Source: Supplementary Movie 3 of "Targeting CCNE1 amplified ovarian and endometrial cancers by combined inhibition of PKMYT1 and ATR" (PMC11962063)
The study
The authors test an inhibitor of the kinase PKMYT1 (RP-6306) and an inhibitor of the kinase ATR (RP-3500), alone and together, in ovarian and endometrial cancer models and in cells with normal or raised cyclin E1 (CCNE1). Both kinases take part in cell cycle checkpoints.

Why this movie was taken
It belongs to a time-lapse set comparing parental and CCNE1-overexpressing cells with different drug treatments. The cells are FT282-hTERT TP53 R175H, an immortalised human fallopian tube line. This one is listed as CCNE1-overexpressing with 125 nM RP-6306 + 25 nM RP-3500, but Movie 6 has the same description, so the treatment is unsure; it could be an untreated control. Single grey channel: a PCNA chromobody fused to TagRFP; puncta in the nucleus mark active DNA replication (S phase). Confocal, 20x, one field, one z plane, every 10 min for 47 h. The methods give 1.244 µm per pixel; whether this holds for the movie file is not confirmed. No clock or scale bar is seen in the frames supplied.

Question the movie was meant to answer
How do individual cells in this condition progress through S phase and mitosis over about two days, and what becomes of them?

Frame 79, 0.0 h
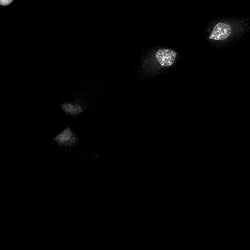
These fallopian tube epithelial cells carry mutant p53 and excess cyclin E1, which drives CDK2 and tends to push cells into S phase early and under replication stress. PCNA is the sliding clamp that holds polymerases on DNA; the chromobody binds it, so clustered replication forks show as nuclear puncta, while outside S phase the signal is diffuse. ATR normally restrains origin firing and, through CHK1, CDK activity; PKMYT1 keeps CDK1–cyclin B inhibited by phosphorylation until replication is finished. Losing both brakes could force cells into mitosis with unfinished DNA. If this is the untreated control, S phase should instead finish before an orderly division.

Two well-separated cells are probably replicating now: their nuclei are bright and densely granular throughout, although one frame cannot fix the stage of S phase. Faint signal beside these nuclei is probably unbound chromobody in the cytoplasm, and the sharp nuclear edge indicates an intact envelope. Their two dimmer neighbours are newborn sisters in G1, respreading with smooth nuclei: a single cell in their place rounded and split about 1.3 h before this frame. A fifth nucleus is cut off by the field edge. No cell is in mitosis.

The recording really began about 10.8 h before this label zero, and its 10 min sampling makes each labelled hour about 0.77 real hours. Clock times in these notes follow the labels; durations called real are converted, because the labels would make every phase look about 1.3 times too long.

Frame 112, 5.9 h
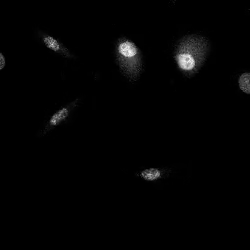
The two newborn sisters have probably crossed from G1 into S phase, roughly 4.7 real hours after their mother split. Their smooth nuclei brighten and become granular from about 4 to 5 h, as expected when origins fire and PCNA loads onto DNA. Their near-synchronous entry fits their shared birth. So short a G1 fits high cyclin E1–CDK2: untreated CCNE1-high cells of this line have a shorter G1 than their parents (PMC9046089), although no parental cells are in this field. A third elongated cell, which moved in from the side, becomes granular over a similar period.

The two brighter cells seem to be leaving their earlier replication pattern. Their sharp puncta blur between about 2 and 4 h while diffuse signal around the nucleus rises, suggesting that less PCNA is held at forks. Late S or G2 is the simplest reading; stalled replication or a focus change as the cells thicken is also possible. Both nuclei remain sharply bounded, and no mitosis is seen, so nothing yet shows forced mitotic entry.

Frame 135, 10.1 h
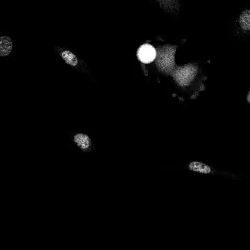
The two bright cells have probably entered mitosis in turn, after about 3 to 4 real hours without clear puncta, supporting the late S/G2 reading. One rounds between 6.7 and 7.4 h, the other between 7.9 and 8.6 h. Their nuclear boundaries disappear into uniformly bright spheres, as expected when CDK1–cyclin B activity rises, the envelope breaks down and chromobody spreads through the cell. Signal saturation hides the chromosomes. Both nuclei still looked granular shortly before rounding, so unfinished replication cannot be excluded, but this coarse texture does not prove it.

The first cell probably divides by 9.0 h, some 1.3 real hours after its envelope broke down: two joined bodies appear, put out thin, ragged margins, then dim as they flatten, consistent with daughters spreading. Neither has a clear nucleus yet, so abnormal exit or early death remains possible. The second has been in mitosis for about 1.5 real hours without dividing; a prolonged mitosis or death could follow. The three later-entering cells remain granular, probably still replicating some 4 real hours after entry.

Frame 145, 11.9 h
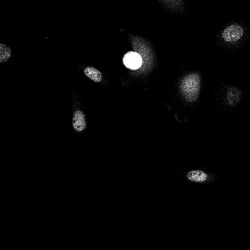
The second mitotic cell is probably delayed in mitosis: it has stayed a smooth, saturated sphere and lost its nuclear boundary about 3 real hours ago, whereas unperturbed human cells usually finish in about an hour and its neighbour divided in 1.3 h. Chromosomes that cannot attach properly, for example because replication was unfinished, could keep the spindle checkpoint active. Its chromosomes are hidden, so a rounded dying cell is also possible, though no fragmentation is seen.

The first cell's two products come apart between 10.1 and 10.6 h, supporting division. One becomes a separate smooth oval; the other stays dim against the arrested cell. Some 2.3 real hours after splitting, neither shows a sharply bounded nucleus. They may be out of focus while still thick, or may have failed to rebuild normal nuclei.

The three later-entering cells keep granular, bounded nuclei, so they are probably still replicating nearly 6 real hours after entry, with no sign of premature mitosis. A cell migrating in shows a few brighter puncta and is probably in S phase too.

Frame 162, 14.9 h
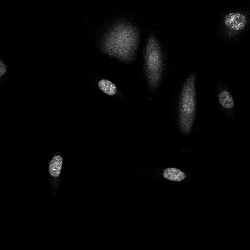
The arrested cell has left mitosis without producing two lasting daughters, about 3.2 real hours after its envelope broke down. At 12.2 h it pinches into two bright, joined bodies with ragged margins, as if a furrow had formed; by 13.0 h it is spreading and dimming, and by 13.9 h it appears as one broad body. Furrow regression, that is failed cytokinesis, fits this best; slippage, as cyclin B is gradually lost, with blebbing remains possible. Either would leave a tetraploid cell. The respreading argues against the death raised earlier.

Both products of the first division lengthen into smooth spindles, so they are probably alive. Yet some 4.7 real hours after splitting they still lack a clear nucleus, as does the undivided cell. Fragmented or leaky nuclei that retain chromobody poorly could explain this, but focus or low PCNA could too.

The three later-entering cells remain granular about 8 real hours after entry, probably still in S phase. The incoming cell's puncta become coarser, consistent with later S phase, while a dim neighbour brightens and turns granular, perhaps starting replication.

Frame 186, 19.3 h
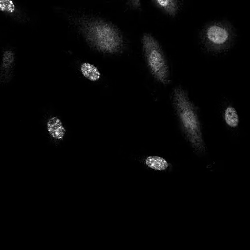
The incoming cell has probably finished replication and entered G2. Its coarse puncta fade between 15.7 and 16.4 h, leaving a smooth, sharply bounded nucleus, as expected when forks finish and the clamps are unloaded. Some 2.3 real hours later it still has not rounded, so nothing here shows premature mitosis.

The three cells that began replicating at about 4 to 5 h now show brighter, more separate puncta, clearest in two of them. This fits mid to late S phase, when forks gather in later-replicating chromatin. About 11.5 real hours of S phase so far is somewhat long for human cells. Untreated CCNE1-high cells of this line have a slightly extended S phase (PMC9046089), so slow forks or replication stress need not mean drug treatment.

A product of the first division shows a distinct nucleus from about 17.1 h, and its sister and the undivided cell gain brighter centres. This weakens the earlier suggestion of lasting nuclear failure: flattening into focus or slow PCNA re-accumulation is likelier, at least for the first. The dim neighbour remains finely textured, so its S-phase entry is unconfirmed.

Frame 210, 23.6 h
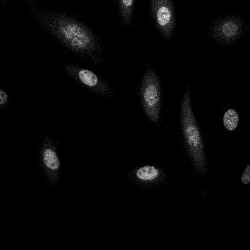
The three cells that began replicating at about 4 to 5 h have probably finished S phase, one after another. Two lose their puncta between 20.0 and 21.4 h, and the third, whose last foci are coarse, between 22.1 and 23.6 h. Nuclei turn smooth while cytoplasmic signal rises, as expected when clamps are unloaded and chromobody is released. S phase therefore lasted roughly 12.5 to 14.5 real hours: fairly slow, but apparently completed before any mitotic entry.

The earlier G2 cell rounds by 20.9 h, after some 3.7 real hours in G2, and appears as two bodies by 21.6 h, only about 40 real minutes later. By 22.9 h one respreading daughter already shows a nucleus; the other has probably left the field. This brisk exit contrasts with the arrested cell, so mitotic failure is not universal here.

The undivided cell's nuclear region is now clearer but broad and seemingly lobed, which fits failed cytokinesis or slippage. Both first-division products now show nuclei, further weakening lasting nuclear failure.

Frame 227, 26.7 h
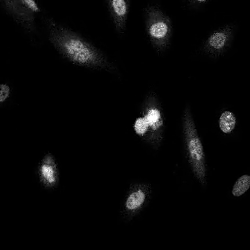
The cells that completed their slow S phase are now entering mitosis. One, after nearly 4 real hours in G2, contracts and brightens by 25.6 h, is a uniform sphere by 25.8 h, having apparently been pulled along its tail to lie beside one of the first-division daughters, and forms two bodies by 26.5 h. Rounding to splitting took only about 40 real minutes, so its chromosomes probably satisfied the spindle checkpoint without the long delay seen in the arrested cell. Whether the daughters build normal nuclei is not yet visible. A second cell contracts and brightens irregularly at 26.5 to 26.7 h, probably starting mitosis; the third keeps a smooth, bounded nucleus, consistent with G2. This staggered entry after puncta disappear argues against premature mitosis in these cells.

The previously dim neighbour gains distinct bright puncta from about 26 h, strengthening the case for S phase, now perhaps in its later part. The undivided cell survives, its broad nucleus granular without clear replication foci. Another cell stays round at the field edge from about 24.3 to 25.8 h and is later replaced there by a spread cell with a nucleus, probably after mitosis.

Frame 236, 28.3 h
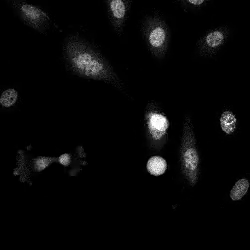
Two more of the slow-S-phase cells have now entered mitosis, and at least one divides promptly. It is a uniform sphere by 26.8 h and two bodies by 27.7 h, about 40 real minutes later, and by 28.3 h its daughters crawl apart on ragged margins, joined by a thin strand, probably the intercellular bridge before abscission. So quick a split suggests no prolonged checkpoint delay. The third cell keeps a bounded nucleus until about 27.6 h, then is pulled along its tail and is a smooth sphere by 27.9 h, consistent with envelope breakdown. Both entered mitosis roughly 4 to 5 real hours after losing their puncta.

The two bodies of the division seen at 26.5 to 26.7 h pile up into a lobed mass by 27.0 to 27.2 h, then a compact, saturated one that does not spread. The daughters are probably stacked on each other and on the first-division daughter beneath them, which keeps its own dimmer nucleus. Furrow regression cannot be excluded while they overlap.

The late-replicating neighbour's puncta coarsen and brighten, strengthening the case for mid to late S phase. The undivided cell survives with a broad, two-lobed nuclear region.

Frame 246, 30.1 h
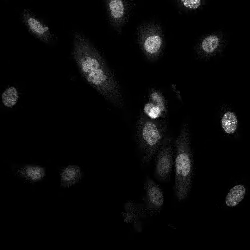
The slow-S-phase cells are now completing division. The last to round, a smooth sphere by 27.9 h, elongates by 28.8 h and is two bodies by 29.0 h, about 50 real minutes later; its daughters spread away and dim, each with a nucleus-like centre by 30.1 h. So short a mitosis argues against a prolonged checkpoint delay. The earlier pair lose their visible bridge by about 29.2 h and regain nuclei, so exit looks orderly. The two sisters whose birth preceded label zero have thus run from division to their own mitosis in about 22 to 23 real hours.

The stacked mass resolves into two spheres by 28.6 h, which separate before one begins spreading, so that cell did divide and its daughters had only overlapped. The dimmer cell alongside is the separate, intact first-division daughter, still in interphase.

The late-replicating neighbour loses most coarse puncta by 30.1 h, probably finishing S phase, while a cell at the field edge becomes more punctate, possibly replicating. In the undivided cell, a clear cleft separates two nuclear lobes, favouring failed cytokinesis with two nuclei over slippage, though one deeply lobed nucleus remains possible.

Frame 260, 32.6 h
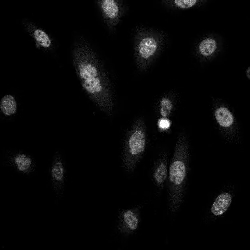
One daughter of the stacked division is slow to leave its rounded state. Its sibling spreads and regains a small, dim, constricted nucleus, but this one shrinks from a lobed body into a single compact, saturated sphere by 31.7 h and stays rounded at 32.6 h, about 5.5 real hours after its mother rounded. Delayed respreading or condensation before death could both explain it; it has not fragmented, and its fate is open. Division without a long arrest can still leave daughters that recover at different speeds.

The other newborn daughters flatten into sharper nuclei with dark patches, probably re-forming nucleoli. None has clear puncta, consistent with G1 despite high cyclin E1.

The late-replicating neighbour loses its last bright puncta by 30.4 h and keeps a smooth, bounded nucleus, probably in G2 for nearly 2 real hours without premature mitosis. The punctate cell at the field edge smooths between 31.7 and 32.6 h, probably also finishing S phase. Another cell, with an increasingly mottled nucleus, and one with a persistent peripheral focus may be replicating. The undivided cell survives with two nuclear lobes.

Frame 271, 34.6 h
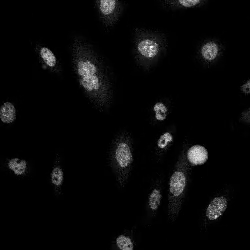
The slow daughter has respread and rebuilt a nucleus, so it was delayed rather than dying. Still compact and saturated at 33.0 h, it flattens abruptly by 33.3 h, and a small, bright nucleus sharpens around a dark gap. Its sibling's nucleus is also constricted. Uneven chromosome segregation could leave such lobed or ring-like nuclei, although nucleoli or ordinary early-G1 remodelling could also explain the gaps.

The late-replicating neighbour enters mitosis at about 33.1 h, after roughly 2.2 real hours in G2. Its nuclear boundary vanishes into a uniform sphere, as expected after envelope breakdown. It has not divided by 34.6 h, about 1.2 real hours later: slower than several earlier divisions, but too soon to call an arrest.

Two other cells show more distinct puncta, strengthening the case that they are replicating. The undivided cell keeps its two nuclear lobes.

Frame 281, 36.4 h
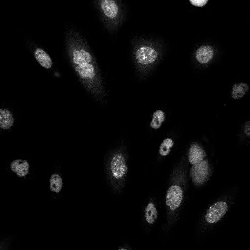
The delayed mitotic cell has now divided, so its spindle checkpoint was probably satisfied eventually rather than bypassed. It elongates by 35.5 h with a small bleb, is two spheres by 35.7 h, and by 36.4 h both daughters are spreading and dimming. Mitosis lasted just under 2 real hours, longer than the 40 to 50 minute divisions but ending in two bodies, unlike the arrested cell. Slow chromosome attachment could explain this, though the chromosomes are hidden; neither daughter has a bounded nucleus yet.

A central cell, which traces back to a daughter of the first division, turns from fine granularity to distinct puncta between about 34.9 and 35.5 h. It is probably progressing through S phase, so its slow nuclear recovery did not stop it cycling. The brightly punctate cell above it is still replicating. A third punctate cell loses its brightest foci by 36.4 h, perhaps nearing the end of S phase. A cell at the field edge, bounded at 35.8 h, is bright and uniform by 36.4 h, consistent with mitotic entry. The paired daughters with small nuclei keep their dark gaps, so the unusual nuclear shape persists.

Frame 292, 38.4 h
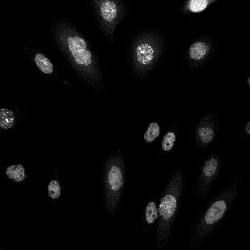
The central replicating cell has probably finished S phase and entered G2. Its puncta shrink to a bright cluster at one nuclear pole at 36.7 to 37.1 h, perhaps the last late-replicating chromatin, then fade by 37.6 to 38.0 h as the nucleus smooths. The third punctate cell also loses its remaining foci, while the cell above the central one keeps coarse puncta, and a cell at the field edge switches from fine granularity to bright foci, consistent with later S phase.

The delayed division has given two living daughters: both spread and show nuclei by about 37.5 to 38.0 h, roughly 1.7 real hours after splitting. The paired small nuclei swell and lose much of their constriction and dark gaps, so early-G1 remodelling now looks likelier than lasting missegregation damage.

The edge cell stays saturated for about 1.5 real hours, then grows ragged, drawn-out margins by 38.4 h, probably leaving mitosis. Any sister would lie outside the field, so its outcome is open.

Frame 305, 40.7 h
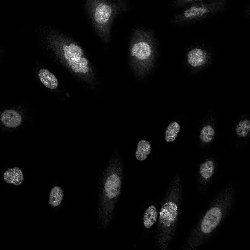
Two more cells have probably finished replication and entered G2. The cell above the central one holds its coarsest, brightest puncta at about 39.1 to 39.6 h, then loses them within an hour while diffuse cytoplasmic signal rises, consistent with late-replicating chromatin finishing and clamps unloading. The punctate cell at the opposite field edge smooths sooner, between 38.7 and 39.1 h. Both keep bounded nuclei, so again nothing suggests mitosis before replication ends.

A large cell low in the field, which traces back to the other daughter of the first division, moves the other way: its granular nucleus gains bright foci, clustered on one side by 40.7 h, probably progressing into mid or late S phase. Both daughters of that division have therefore probably replicated, so their early lack of clear nuclei was not lasting damage.

The edge cell flattens abruptly by 39.1 h and rebuilds an elongated nucleus, supporting mitotic exit; a faint body beside it could be a sister, but division remains unproven.

The undivided cell still survives with two nuclear lobes. It becomes slightly brighter where they meet, perhaps from overlap, without distinct puncta. Several smaller nuclei also look more granular, but their S-phase entry is uncertain.

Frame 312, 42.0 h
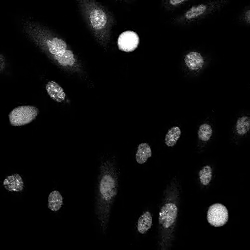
Three cells enter mitosis almost together, each after a phase without clear replication foci. The smooth-nucleus cell low in the field rounds between 41.6 and 41.8 h. The upper cell becomes a saturated sphere between 41.8 and 42.0 h, while the left-edge cell contracts into a uniform oval over the same interval. Loss of each nuclear boundary fits envelope breakdown under rising CDK1–cyclin B activity. Their gaps without puncta differ: about 3.7 real hours in the low cell, 2.3 in the left-edge cell if it is the one that smoothed near 39 h, and 1.7 in the upper cell. The upper nucleus stayed finely textured until rounding but lacked distinct puncta, so nothing clearly shows entry with active forks, though a little unfinished DNA could escape detection.

The large cell beside a small nucleus loses most of its clustered foci, keeping one at the nuclear margin, so its S phase is probably ending. The small nucleus below the undivided cell gains sharper puncta, making S-phase entry likelier there; the undivided cell keeps its two nuclear lobes.

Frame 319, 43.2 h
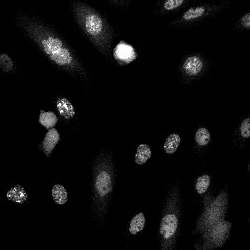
All three mitotic cells now reach anaphase or cytokinesis about an hour or less after rounding, so their spindle checkpoints were probably satisfied without a long delay. The cell low in the field splits first, by 42.3 h; its daughters spread into thin, dim sheets with no distinct nuclei yet, probably because they are newly flattened. The left-edge cell rounds fully, elongates by 42.9 h and forms two bodies by 43.0 h, which are already drawing out ragged margins. The upper cell is less clear: two unequally bright, overlapping bodies at 43.0 h become one compact, saturated mass by 43.2 h. Stacked daughters could explain this, as in the earlier doubtful division, but failed cytokinesis remains possible.

The large cell loses its last marginal focus, consistent with finishing S phase and entering G2. The small nucleus below the undivided cell and a lower-left nucleus gain coarser, brighter puncta, so both are probably in mid to late S phase. The undivided cell remains bright where its lobes meet, without clear replication foci.

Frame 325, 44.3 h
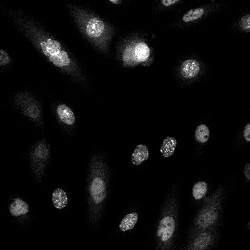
Two cells are probably finishing replication within an hour of each other. The lower-left nucleus loses most of its puncta between 43.4 and 43.8 h, keeps a few foci at its margin until 44.1 h, then smooths. The small nucleus below the undivided cell holds coarse foci until about 43.9 h, then fades to one central cluster, perhaps its last late-replicating chromatin. Both stay bounded, so replication again seems to end before mitosis. Two other nuclei, one beside the lower-left cell and one right of centre, become more sharply punctate, consistent with advancing S phase.

The upper cell's compact mass resolves after 43.9 h into a dim, spreading body beside a bright, rounded one, making overlapping daughters likelier than failed cytokinesis, though separation is not yet clear. The left-edge daughters crawl apart, lose their visible connection by 44.3 h and show faint nucleus-like centres. The low pair's granular centres suggest nuclear re-formation about 1.5 real hours after splitting. The undivided cell keeps its two lobes.

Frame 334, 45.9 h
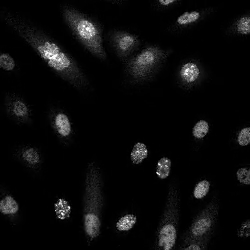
The upper cell's division has produced two separate daughters, so the failed cytokinesis considered at 43.2 h now looks wrong. Its bright, rounded body flattens over its partner by 45.0 h, and by 45.4 h a dark gap divides two cells, each with a nucleus. That is about 2.7 real hours after rounding, most of it spent with the daughters overlapping rather than in mitotic arrest. The left-edge daughters also regain small, bounded nuclei by about 45.4 h, consistent with envelope re-formation and PCNA import in early G1.

The small nucleus below the undivided cell loses its last central cluster by about 45.4 h and smooths, probably entering G2. The cell right of centre goes from many puncta to a few bright foci at the nuclear margin, as expected when late-replicating peripheral heterochromatin is copied last. Its left neighbour and the punctate lower-left cell become coarser, so both are probably advancing through S phase. The undivided cell survives with two lobes, about 26 real hours after leaving mitosis.

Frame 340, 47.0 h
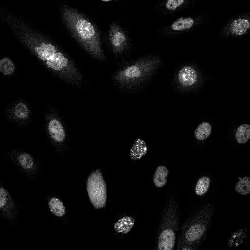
The tailed cell low in the field has entered mitosis from a smooth nucleus without visible replication foci. It traces back to a daughter of the first division, so about 29 real hours after birth, and some 7 h after losing its puncta, a descendant that was slow to show a nucleus has reached mitosis. Between 46.5 and 46.6 h its nuclear boundary vanishes and chromobody fills the still-elongated body, so envelope breakdown precedes full rounding; by 47.0 h it has contracted into a bright oval. Its outcome falls beyond the movie.

Its punctate left neighbour is probably finishing S phase: dense foci dwindle to a few at the nuclear margin by 46.5 h and are nearly gone by 47.0 h. The cell right of centre loses its marginal foci sooner, by 46.3 h, and smooths, consistent with entry into G2. Its left neighbour and the cell low in the middle develop coarser puncta, so both are advancing through S phase.

The undivided cell survives with two lobes and a deeper cleft, further favouring two nuclei; its texture is slightly grainier, but distinct foci are still missing. Overall, most followed cells replicated, divided and survived, and that early failure remained the exception, which fits untreated cells better than cells without both brakes.

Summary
PCNA clamps gather where DNA is copied, so chromobody puncta report S phase, smooth bounded nuclei G1 or G2, and signal filling a rounding cell envelope breakdown. ATR and PKMYT1 normally restrain CDK activity until replication ends; high cyclin E1 pushes against that restraint. Clock times below are labels; durations are real, since label zero falls 10.8 h into the 47 h recording and a labelled hour is about 0.77 real hours.

Two cells, replicating at label zero, entered mitosis near 7 and 8 h. One divided in 1.3 h. The other stayed in mitosis about 3.2 h, began to pinch in two, then respread as one large cell with two nuclear lobes that survived to the end. Two newborn sisters had a G1 of about 4.7 h; they and a third cell spent about 12.5 to 14.5 h in S phase and 4 to 5 h in G2, then all divided. The sisters' whole cycle took 22 to 23 h. More divisions followed, around 21 to 22 h, 33 to 36 h and 42 to 43 h. Both daughters of the first division later replicated, and one entered mitosis at 46.6 h.

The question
Largely answered. Most followed cells finished visible replication, spent roughly 1.7 to 5 h in G2 (one about 7 h), divided within half an hour to two hours of rounding, and survived. The punctate nuclei at 19.3 h, the two-lobed cell from 32.6 to 47.0 h and the growing number of cells, some perhaps arriving by migration, show this best. I saw no clear premature mitosis and no confirmed death; the first two mitoses are the least certain, because their nuclei were still grainy before rounding. Saturation hides chromosomes, and cells leave the field.

The behaviour argues against the listed treatment. Movie 6, with the same description, shows cells held round for many hours (about 14 h in one) and fragmenting, and the RP-6306-only movie also shows long rounding, up to about 8 h; here the longest mitosis is about 3 h and the cells multiply, as in the untreated parental movie. In earlier work on this line, RP-6306 sent most CCNE1-high cells into mitosis before replication ended, while untreated ones had a short G1 and slightly long S phase (PMC9046089). This is therefore probably the untreated CCNE1-overexpressing control, the condition otherwise missing from the set. One field per condition cannot prove it.

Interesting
The two-lobed cell shows no clear replication foci for about 27 h after failed division, despite mutant p53 and high cyclin E1, and turns slightly grainier only at the end. Fibroblasts made binucleate without other damage usually do enter S phase (PMC554097), so damage or stress from its long mitosis, a p53-independent G1 hold, or undetected replication are all possible. Moderately sure of the missing foci, unsure of the cause. Test with EdU, DNA content, and p21 and YAP staining.

The first division's products took over 6 h to show distinct nuclei, whereas many later daughters took about 1 to 2 h, and one took nearly 20 h to show distinct puncta. Yet both cycled, so lasting nuclear failure is unlikely. Thick, out-of-focus cells or slow import could explain the delay. Low confidence; z-stacks with lamin and NLS reporters would help.

Three followed S phases lasted about 12.5 to 14.5 h, yet ended in division. Cyclin E1-driven slow forks fit best, though imaging light could add to it. Fairly sure of the duration, not the cause. DNA fibre assays, parental cells and lower-exposure imaging would separate these.

